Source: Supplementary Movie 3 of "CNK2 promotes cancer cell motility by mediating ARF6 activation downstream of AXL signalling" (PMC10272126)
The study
The authors use shRNA knockdown and re-expression of CNK2 versions in cultured human cancer cell lines to test what this protein does in cell movement and signalling.

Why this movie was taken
It is a rescue experiment on the PH domain of CNK2A, a domain type that can bind membrane phosphoinositides. U2OS osteosarcoma cells were grown to confluence in two-well inserts; removing the insert leaves a cell-free gap (the artificial wound). Four labelled panels, left to right: shNT (non-target control shRNA); shCNK2; shCNK2 + GFP-CNK2A WT; shCNK2 + GFP-CNK2A W591A (tryptophan 591 in the PH domain changed to alanine). The GFP constructs are shRNA-insensitive. Images are greyscale phase contrast with a 10x objective; GFP is not shown. Images were taken every 5 min; the printed clock (hr:min) runs from 00:00 to 36:00. No scale bar is visible in the first and last frames.

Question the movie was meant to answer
How do the cells at the edges of the gap behave over time in each of the four conditions, and does the PH-domain mutation make a difference?

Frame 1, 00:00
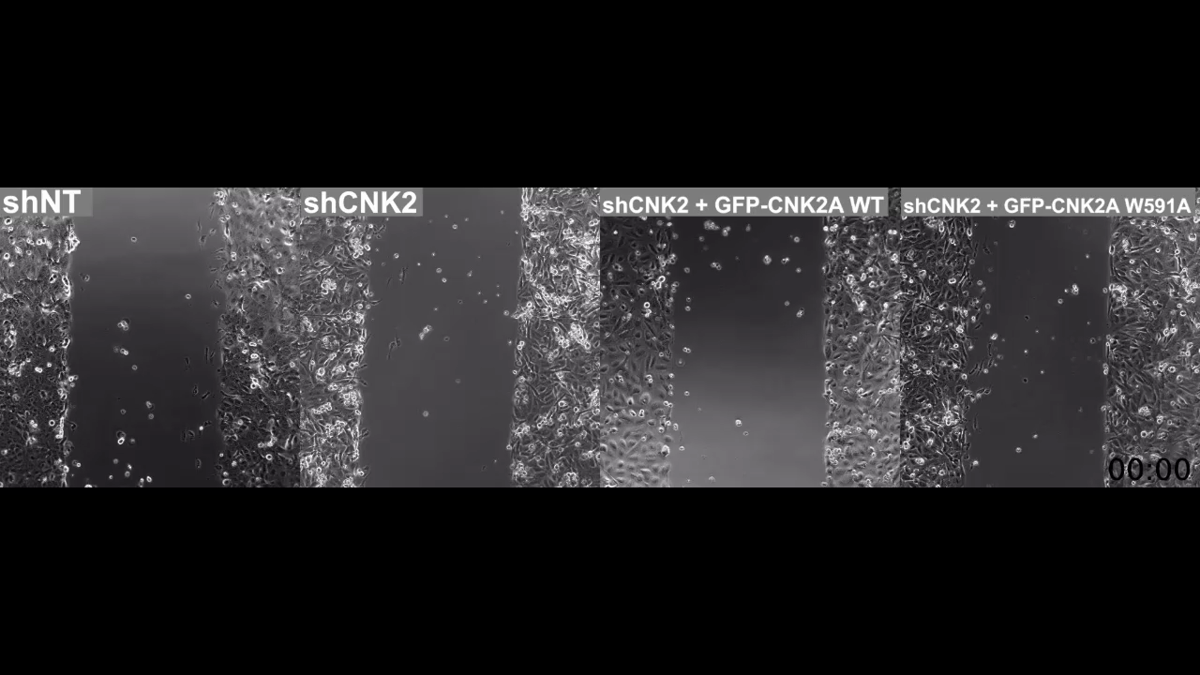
Each panel holds two facing sheets of U2OS osteosarcoma cells, a mesenchymal-type line whose cells tend to hold one another loosely. When the insert comes out, edge cells lose neighbours on one side. In such cells, free space normally favours Rac- and Arp2/3-driven lamellipodia, new integrin adhesions at the front and actomyosin retraction at the rear, and followers move into the room left behind. Phosphoinositides help set where the front forms, so a scaffold with a PH domain could place signalling proteins at that membrane. Knockdown tests whether migration needs CNK2; wild-type CNK2A tests whether the defect, if any, is specific; W591A tests whether the PH domain matters, probably through membrane binding.

At 00:00 the sheets have not yet advanced: their margins are fairly straight, still shaped by the insert wall, and the gaps are similar in width, so the four conditions start nearly matched. The sheets are crowded with spindle-shaped and polygonal cells, less densely in the wild-type rescue. Round, phase-bright cells lie on them and in the gaps, probably loosely attached, dying or dividing. A few flat, elongated cells already sit ahead of one margin in shNT, of the W591A margin next to the rescue panel and, more sparsely, in shCNK2. They were probably left by insert removal or leakage and should not be counted as migration.

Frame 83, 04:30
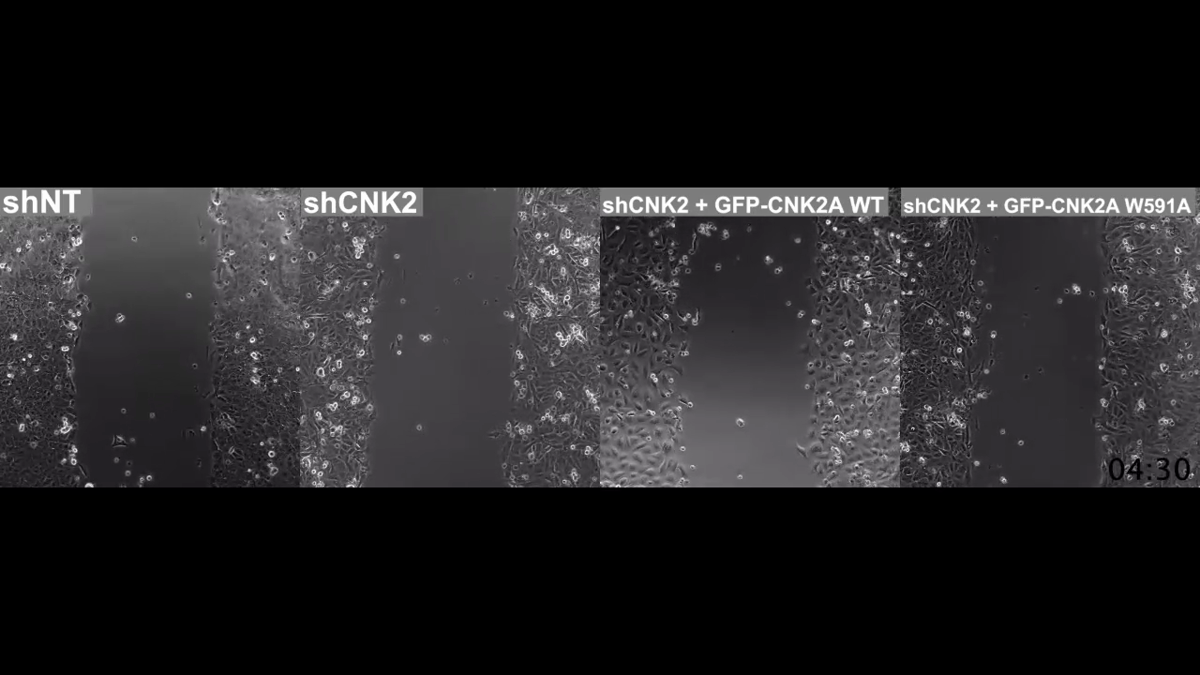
The edge cells have begun crawling into the open space, but only by a small fraction of the gap, so this is mostly the start-up phase, when cells polarise and build forward protrusions and adhesions. The wild-type rescue has moved most, narrowing its gap by about a sixth: both its margins have turned ragged, and single elongated cells lead the sheet, as expected where mesenchymal cells pull apart easily. The shNT, shCNK2 and W591A gaps have each narrowed by about a tenth or less, shNT with a straighter front. One margin of shCNK2 and one of W591A have hardly moved. Knockdown therefore does not yet lag behind shNT, and the rescue's lead could come from its CNK2A or from a sparser sheet whose cells separate more easily.

Many cells in the sheets look flatter and less phase-bright, mainly within the first 1.5 hours, probably from respreading after insert removal, although refocusing could contribute. Several round cells in the gaps vanish early, which suggests they were loose, while clumps on the shCNK2 sheet persist.

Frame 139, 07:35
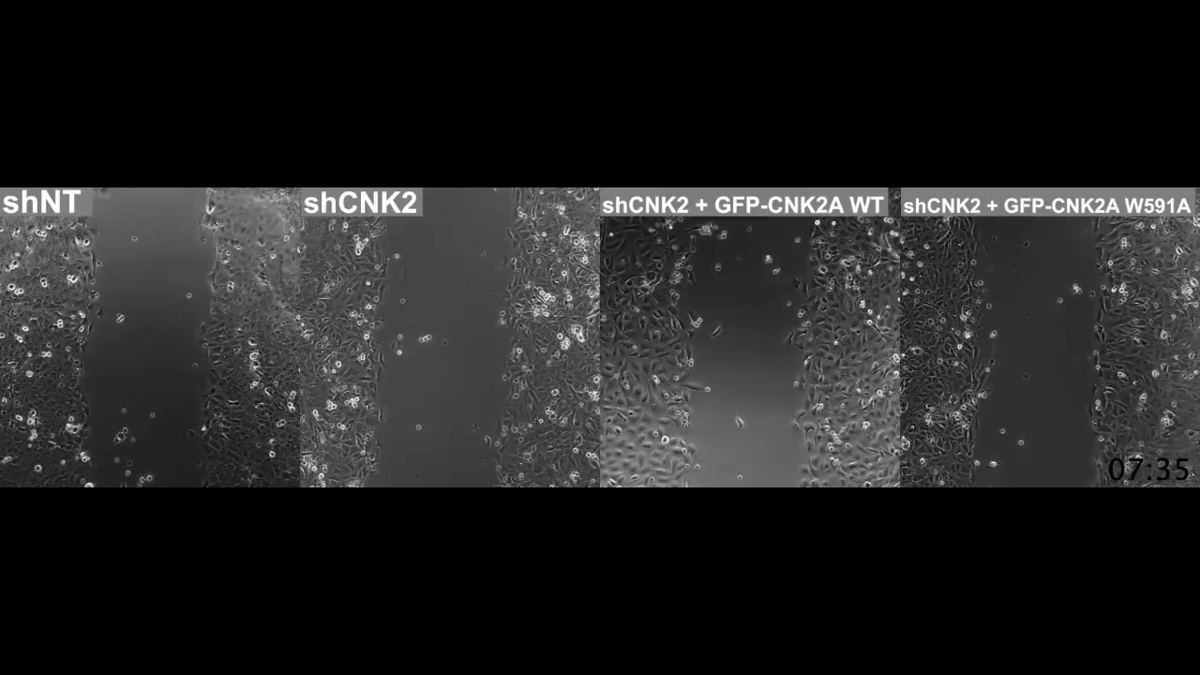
The sheets keep crawling slowly, and the wild-type rescue is pulling ahead. Between 04:30 and 06:00 one of its edge cells, elongated beside a bright clump, separates from the margin and moves on alone, and a round cell stranded in the gap spreads into a spindle. So these mesenchymal cells can spread and crawl without touching neighbours. In shNT the margins have now clearly moved inward. Spindle-shaped edge cells shift position individually, some lying along the margin and others slipping just ahead, so the front advances as loosely linked cells that have not all turned into the gap. This probably reflects repeated protrusion, adhesion and rear release. The shCNK2 sheets gain about as much as shNT, from both sides. W591A gains least, almost entirely from the margin facing away from the rescue panel, so the early order does not yet follow the expected one.

Many round cells in the shNT sheet appear within 30 minutes or so, often as touching pairs, which favours mitotic rounding and division over death for those cells. Such divisions add cells but probably contribute little to three hours of edge movement. The small clump in the shNT gap stays put, so it is not migrating.

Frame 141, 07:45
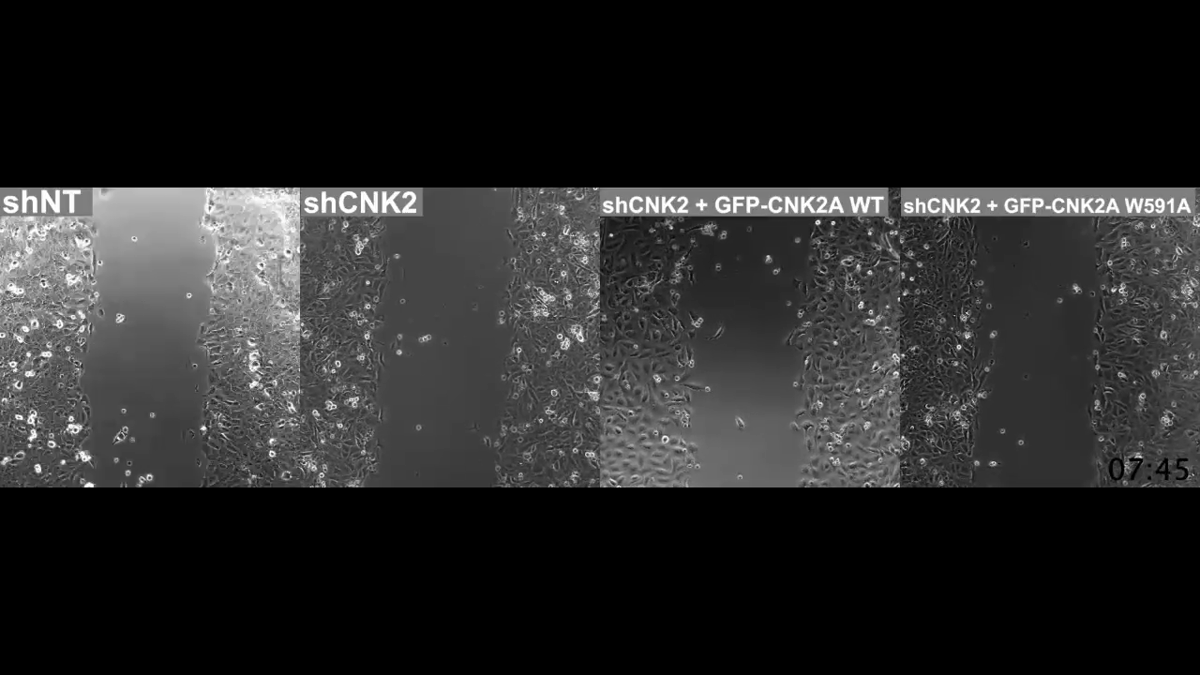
The margins have not measurably advanced in any condition over these ten minutes, as expected for a slow crawl in which each edge cell needs many cycles of protrusion, adhesion and rear release to gain a cell length. In shNT, the spindle-shaped cells at the protruding part of the front keep their places and orientation, with only slight shifts at their tips. The overall brightening of that panel is a change in illumination and should not be read as cells spreading or thinning.

Cell shape changes faster than sheet position. Behind the shNT edge, a touching round pair loses much of its bright rim while nearby round cells keep theirs, probably daughters starting to re-adhere and flatten after division. Deeper in the sheet, a couple of cells become rounder and brighter, consistent with mitotic entry, although phase contrast alone cannot prove it. The isolated round cells in the gap stay put. Nothing here changes the comparison between knockdown, wild-type rescue and W591A.

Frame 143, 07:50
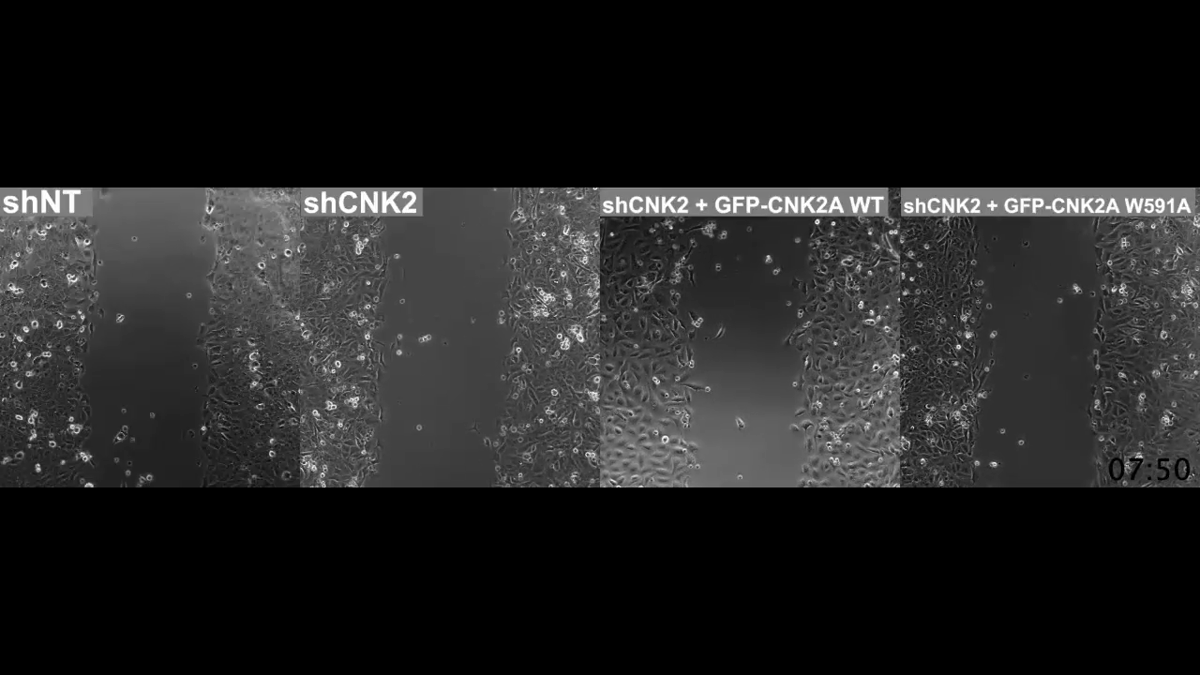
The sheets did not measurably advance in these five minutes, in any condition. Cells of this kind typically crawl at well under a micrometre per minute, so an edge cell would gain only a small part of its length, too little to resolve at this magnification. In shNT, the spindle cells at the protruding front keep their positions and orientation. Any protrusion and retraction of their lamellipodia is probably still going on below what the images show.

The shNT panel has dimmed again with its cells in place, confirming that its earlier brightening came from illumination. Under this restored light, a pair of round daughters behind the edge, still two separate bright rings at 07:35, remains one partly rimmed body, so their re-adhesion is probably real. A cell deeper in the sheet that had rounded by 07:45 stays spherical, which supports mitotic entry or weak attachment over a trick of brightness. The shCNK2, wild-type rescue and W591A margins also hold, leaving the comparison unchanged.

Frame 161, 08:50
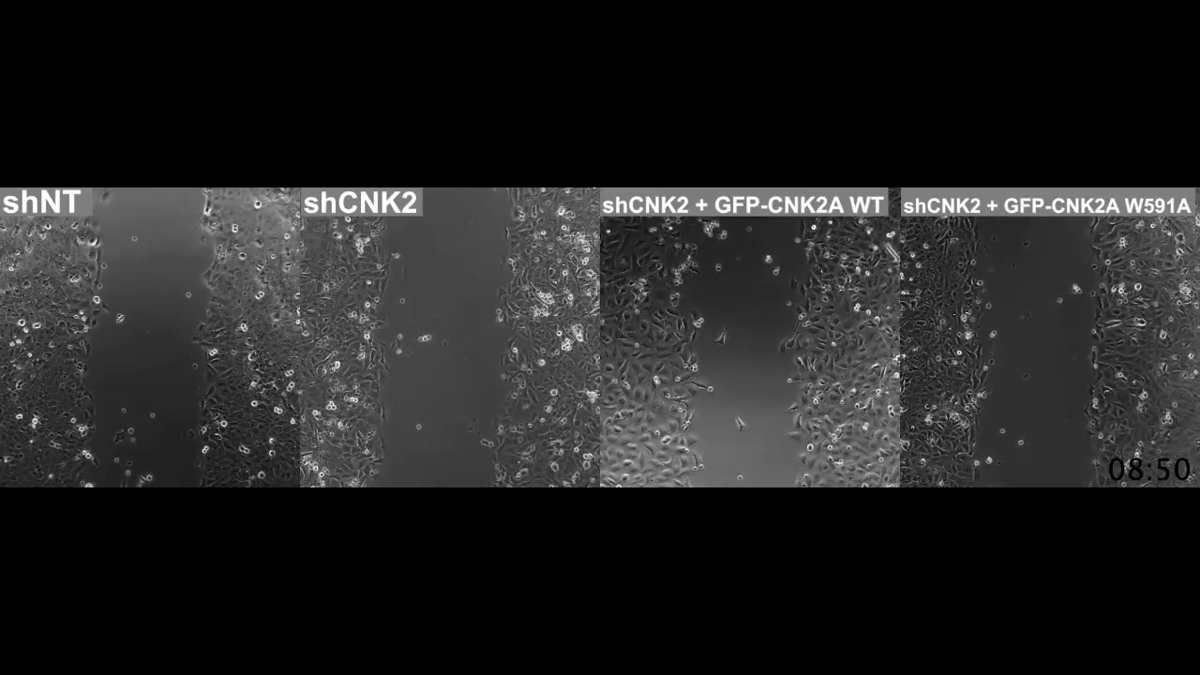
Several shNT cells go through mitosis within this hour, so the rounding there is largely proliferation. Behind the margin on the side next to the shCNK2 panel, flat cells retract into bright single spheres and, in at least five cases, become touching pairs by 08:50. One near the front is still rounding at 08:30, spherical at 08:35 and paired at 08:50. This sequence supports the earlier mitotic reading better than the pairs alone did. Known mitotic physiology would explain it: cells dismantle most focal adhesions, stiffen their actomyosin cortex, then pinch in two by cytokinesis. While round they probably cannot crawl, so a dividing edge cell briefly stops contributing to the advance. Not every round cell is mitotic: one separated pair deeper in the sheet stays unchanged all hour.

The wild-type rescue gains most ground, narrowing its gap by about a tenth, while one lone cell in the gap reshapes its processes with little net travel. The shNT and shCNK2 sheets creep forward by similar small amounts, and W591A hardly moves. With knockdown still level with control, the mutant's effect cannot yet be judged.

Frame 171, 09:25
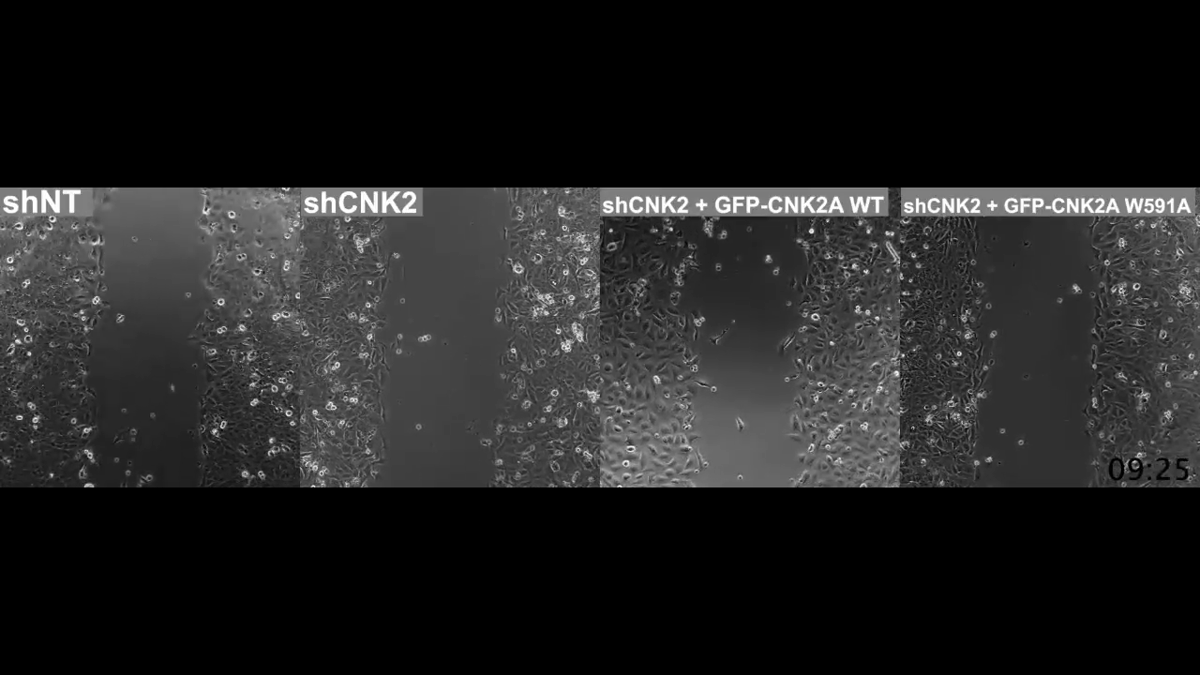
Mitosis continues in the shNT sheet and now reaches the margin itself. One edge cell is already rounded at 08:50, becomes more spherical by 09:05 and is a touching pair by 09:15, still a pair at 09:25. A cell deeper in the sheet brightens and rounds by 09:05, lengthens at 09:15 and is a pair by 09:25, consistent with anaphase elongation followed by cytokinesis. Another round cell splits by 09:05. The edge pair stays where its mother stood, so division there adds a cell without carrying the front forward, probably because the daughters must rebuild adhesions first.

Nearby, an elongated bright body loses its rim between 08:50 and 09:25 while neighbours stay bright, making re-spreading after division more convincing than my illumination-limited earlier example.

In the wild-type rescue, the upper lone cell in the gap stretches into a longer, thinner form, probably with its ends pulling against adhesions, but travels little. The sheet margins barely move in any panel, leaving the W591A question open.

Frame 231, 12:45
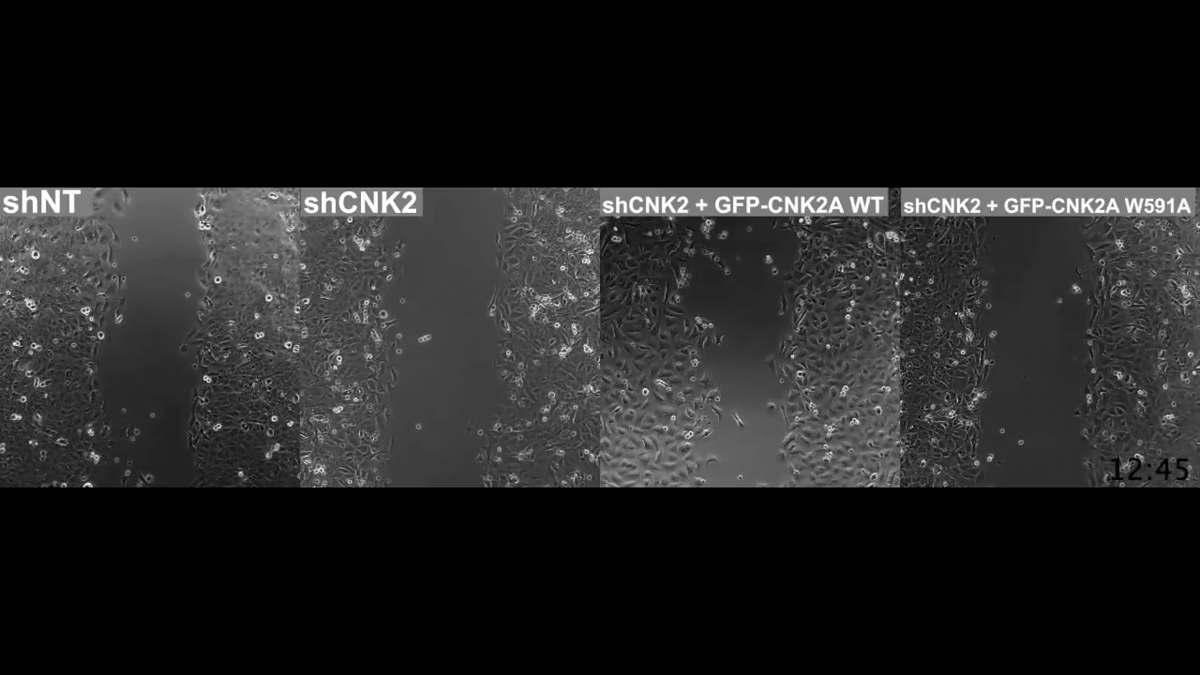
Sustained crawling over these three hours now shows as narrower gaps, most clearly in the wild-type rescue, which loses about a third of its remaining width. Its ragged front closes on the upper lone cell, while the lower one stays nearly in place, so the sheet is catching up with its outliers. In shNT, spindle-shaped edge cells slip ahead while many lie parallel to the margin, and by 12:45 they reach the stationary clump. Their alignment suggests that loosely linked mesenchymal cells slide along one another as much as they push forward.

The dividing shNT edge cell supports my earlier reading: its daughters are still rounded at 10:00 and largely flattened by 10:30–11:05, so division costs it roughly an hour or two of crawling. Another edge cell has rounded by 12:45, probably entering mitosis.

The shCNK2 sheets gain about as much ground as shNT, so losing CNK2 has not yet visibly slowed closure in this field. W591A gains least, and its margin next to the rescue panel stays almost still. The mutant is clearly behind wild-type CNK2A, as expected if PH-domain function is needed, but mutant expression is not shown here.

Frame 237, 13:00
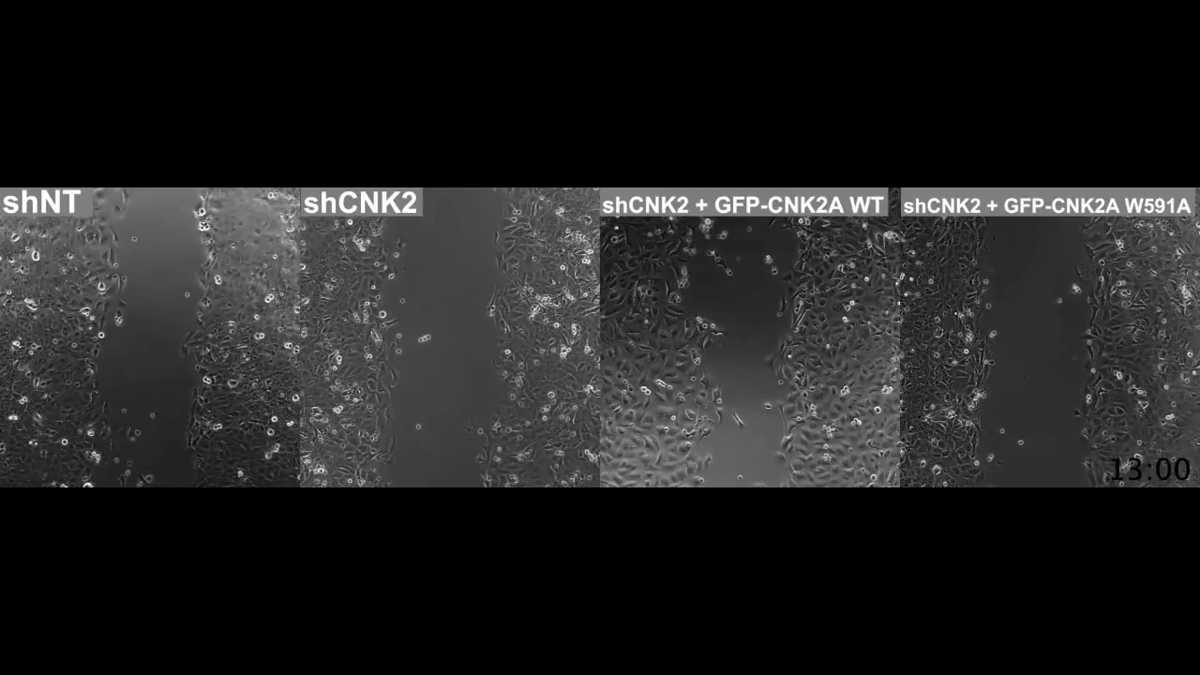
Two shNT cells complete the visible part of division within this quarter hour, in the sheet next to the shCNK2 panel. The one just behind the margin is a single sphere at 12:45, slightly longer at 12:50 and a touching pair by 12:55. The deeper one stays spherical through 12:55 and is a pair by 13:00. The change from sphere to pair within about 5–10 minutes fits anaphase elongation followed by contractile-ring furrowing, although chromosomes and the ring are not visible. A nearby pair stays rounded throughout, as expected because rebuilding adhesions and re-spreading take much longer than furrowing. A round cell in the wild-type rescue probably also divides.

At the protruding shNT front, the foremost cell changes from a compact body to a flatter, longer form with little net advance, probably by remodelling its protrusions and adhesions. The margins otherwise hold in all four conditions, so this interval adds nothing on W591A.

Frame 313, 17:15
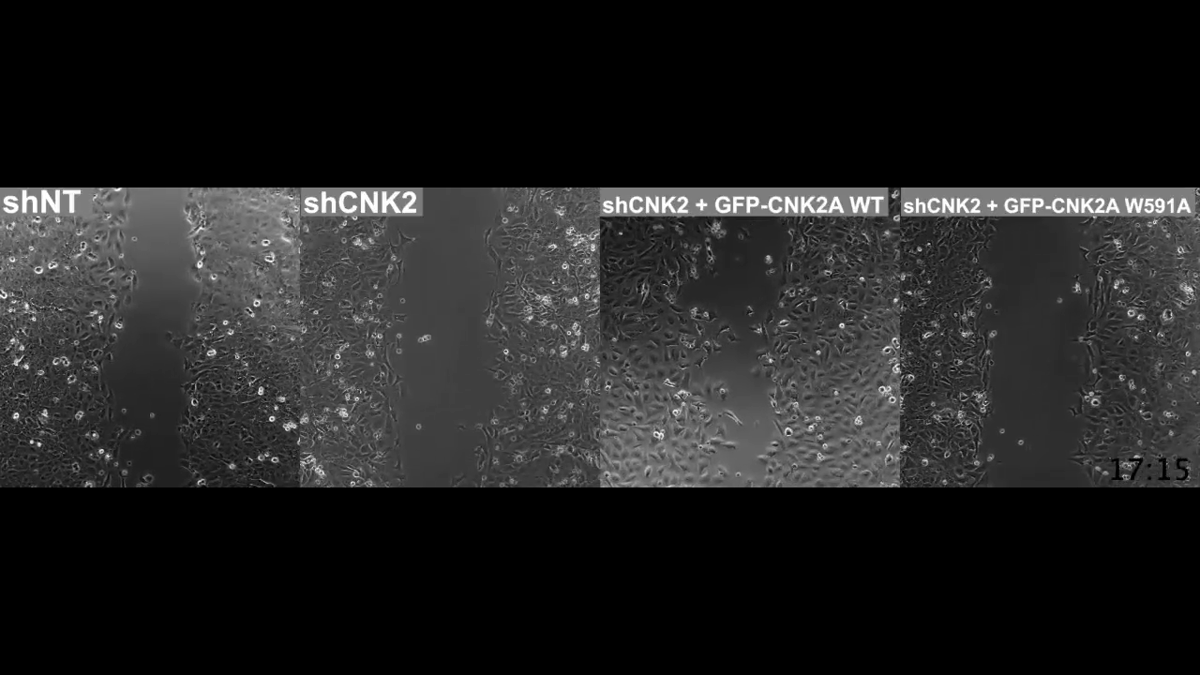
The shNT and wild-type rescue sheets keep closing the gap by slow crawling. In shNT, cells along the lower part of the front spread forward as loosely connected, flattened spindles, while the stationary clump stays put at the margin. The wild-type rescue advances unevenly: its opposing cells come closest midway along the gap, where leaders already protruded, while a wide bay remains above. This is probably outgrowth by a few persistent cells, with followers filling in behind.

shNT now pulls away from shCNK2 for the first time: it loses about a quarter of its remaining gap, while shCNK2 and W591A lose only about a tenth. That is the first clear sign of a knockdown deficit in this field, and W591A fails to correct it, which hints that rescue needs PH-domain function. Many W591A edge cells lie along the margin, but shNT cells do too, so alignment alone does not explain the lag.

Two shNT cells near the edge appear as pairs by 13:45 and are largely flattened by 14:25, faster than the one to two hours I suggested earlier. Three neighbouring cells farther back round up by 15:55, and most of their descendants are re-spreading by 17:15. Mitosis is therefore probably only a brief pause in crawling.

